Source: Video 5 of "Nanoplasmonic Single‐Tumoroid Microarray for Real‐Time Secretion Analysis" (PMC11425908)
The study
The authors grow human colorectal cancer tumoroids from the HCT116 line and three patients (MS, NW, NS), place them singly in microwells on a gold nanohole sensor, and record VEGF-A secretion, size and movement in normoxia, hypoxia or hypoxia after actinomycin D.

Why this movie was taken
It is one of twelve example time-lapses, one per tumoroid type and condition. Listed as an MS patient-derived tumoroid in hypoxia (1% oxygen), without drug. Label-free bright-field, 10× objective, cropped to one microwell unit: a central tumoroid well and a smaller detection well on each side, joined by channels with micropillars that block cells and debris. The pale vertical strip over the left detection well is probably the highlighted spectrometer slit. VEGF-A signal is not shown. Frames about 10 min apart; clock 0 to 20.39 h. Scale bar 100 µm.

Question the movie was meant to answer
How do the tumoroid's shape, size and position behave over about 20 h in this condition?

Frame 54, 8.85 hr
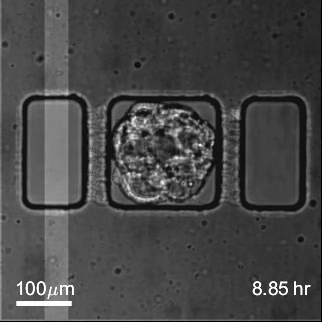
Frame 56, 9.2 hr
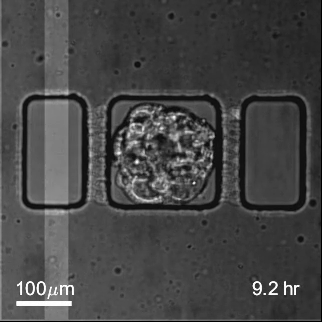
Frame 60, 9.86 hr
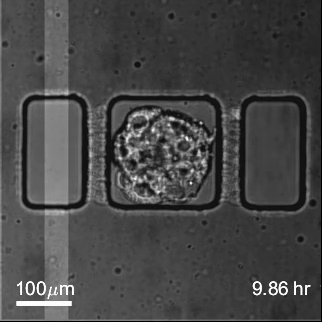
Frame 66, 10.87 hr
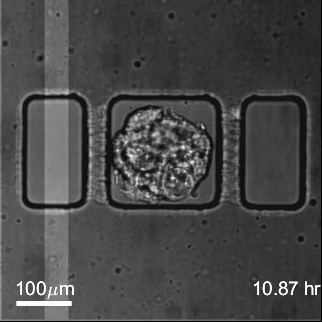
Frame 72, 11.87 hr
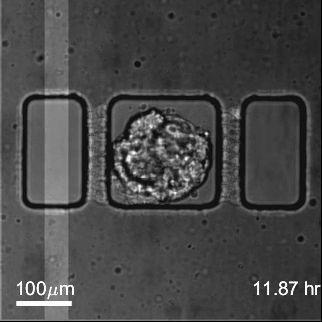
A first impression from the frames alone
One cell group seems to bud, sink back, bud again and be reabsorbed at the same site. Seen: a cap appears at the upper-left edge (frame 46) and becomes a notched lobe (49-72). The outline then smooths over it (77-80). A bounded granular patch remains visible under the smooth edge in frames 80-81, and a lobe about 70 µm wide stands out at about that place in frame 82. It necks through about frame 105, then broadens into the body by 123. The notes treat these as separate lobes. Inference: this may be one sorted cell group with its own tension or adhesion, cycling between partial separation and re-merging twice in about 13 h, as in reversible wetting between two tissue phases. If so, tumoroid 'shape' reflects an internal boundary near balance rather than random remodelling. Rolling that brings different groups into view is the main alternative.

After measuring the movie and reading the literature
One tumoroid lobe persists; re-budding not supported
In one movie, a bump on the edge of a patient-derived colorectal tumour ball that seems to bud, vanish and bud again stays at about the same height while tissue beside it rises, and shows again when the whole ball suddenly shifts and the tissue beside it drops, so a second budding is not supported.

The first reader saw a cell group at the upper-left edge of a patient-derived colorectal tumoroid bud, sink, bud again and be reabsorbed, and suggested two tissue phases near a wetting balance. This is one event in one tumoroid.

What limits the answer comes first. Cell identity across frame 82 cannot be proved without labels. Against a matched null, patch and core templates fail at the 81-to-82 step; slit, crescent and a larger lobe-plus-slit template pass, so 3 of 5 support the same group. Across 81 to 84 direct matches mostly fail. Tilt and tension could not be tested.

The lobe is real. It starts as a cap at frame 46, holds a round, bright-walled space at 56-63 and is granular by 66. Up to frame 81 it is one continuous object: direct matches from 78 to 81 all beat the null, and every step from 78 back to 66 is strong. By eye, patch and slit persist through 83.

Sinking is not supported. As the outline smoothed, the lobe's rim stayed 100-104 um above the internal core in 10 of 10 frames (72-81), while the left shoulder rose from 58 to 80 um. Re-budding is not supported either: at 82 the rim was about 91 um above the core, lower than before, and the right shoulder had dropped from 84 to 63 um. An earlier, poorer outline detector disagreed, giving a lobe edge that fell to 104 um and returned to 111 um; I trust it less because it failed at 79-81 and near the wall.

What changed at 80-84 was the whole tumoroid: shifts of 8 and 6 px upward, small turns, and 8% area loss in one frame, with a stable background. A tilt or whole-body deformation that exposed the lobe is the simplest inference. Left neck depth later rose and fell, so real relief changes after 84 are possible. At 123 the lobe is still demarcated against the wall, so 'reabsorbed' overstates the end.

Lobes are ordinary for this patient line: Fig. 3c shows a multi-lobed MS tumoroid. None of five other movies showed the cycle at the frames sampled; one had a vesicle-like lobe inflating and collapsing, one had merging lobes.

The paper reports size, displacement and VEGF-A only. Organoid collapse, rotation, fusion and budding are known (PMC7903752). I put a persistent lobe with changing exposure at about 65% and active cycling at about 6%.

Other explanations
1) Active cycling of a sorted cell group by reversible wetting or tension (first reader): about 6%. For: slit-like sharp boundary; later change in neck depth; the call-34 edge values. Against: no fall in lobe height while the outline smooths and no outward move at 82; the re-appearance coincides with whole-body motion. Tension and adhesion are untested.
2) A different group rolled into view at 82-84: about 12%. For: patch and core links at 81->82, and three of four 81->84 links, are not above the matched null; texture changes broadly by 84. Against: slit, crescent and lobe-plus-slit templates beat the null maximum at 81->82 and the slit-crescent spacing holds.
3) Local deflation, contraction or cell shedding changing relief without tilt: about 15%. For: cavity gone by 66; area falls about 24% from frames 45 to 90; shoulders drop at 82. Against: abrupt, and with a whole-body shift.
4) Focus, stage or splice artefact: about 2%. Background is stable and no duplicate frame was found.

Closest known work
Nearest opened: PMC7903752, long-term imaging of pancreas and cholangiocarcinoma organoids: inflation and sudden collapse, rotation, fusion, spontaneous 'budding'. Same: lumen swelling/decline, whole-organoid motion, bud-like outlines. Differs: other tissues, mostly fluorescent light-sheet. What is left as new: only that one lobe in one colorectal tumoroid changes visibility this way, which is not a new mechanism.
PMC11269295 (opened): PDAC organoids form, swell and fuse lumens; collagen-embedded and branched, no such lobe in the passages read.
Not opened, abstracts only: PMC7387529 (spheroid fusion beyond the liquid-drop model); PMC8358442 (ovarian moruloid clusters coalesce and become lumen-bearing); PMC5537356 (tissue separation by interfacial tension in Xenopus).

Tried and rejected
Two segmentations caught the well wall or debris. The third clips at the walls; its areas are trends only. Radial outline detection failed in many sectors and is replaced by the vertical rim measure. The first tracker lost the patch at 82-84; the rotation-aware one used body motion from a check as prediction. The first null did not match that search and is replaced by a check. Polar maps were only inspected by eye. Searches in checks gave no direct match beyond PMC7903752.

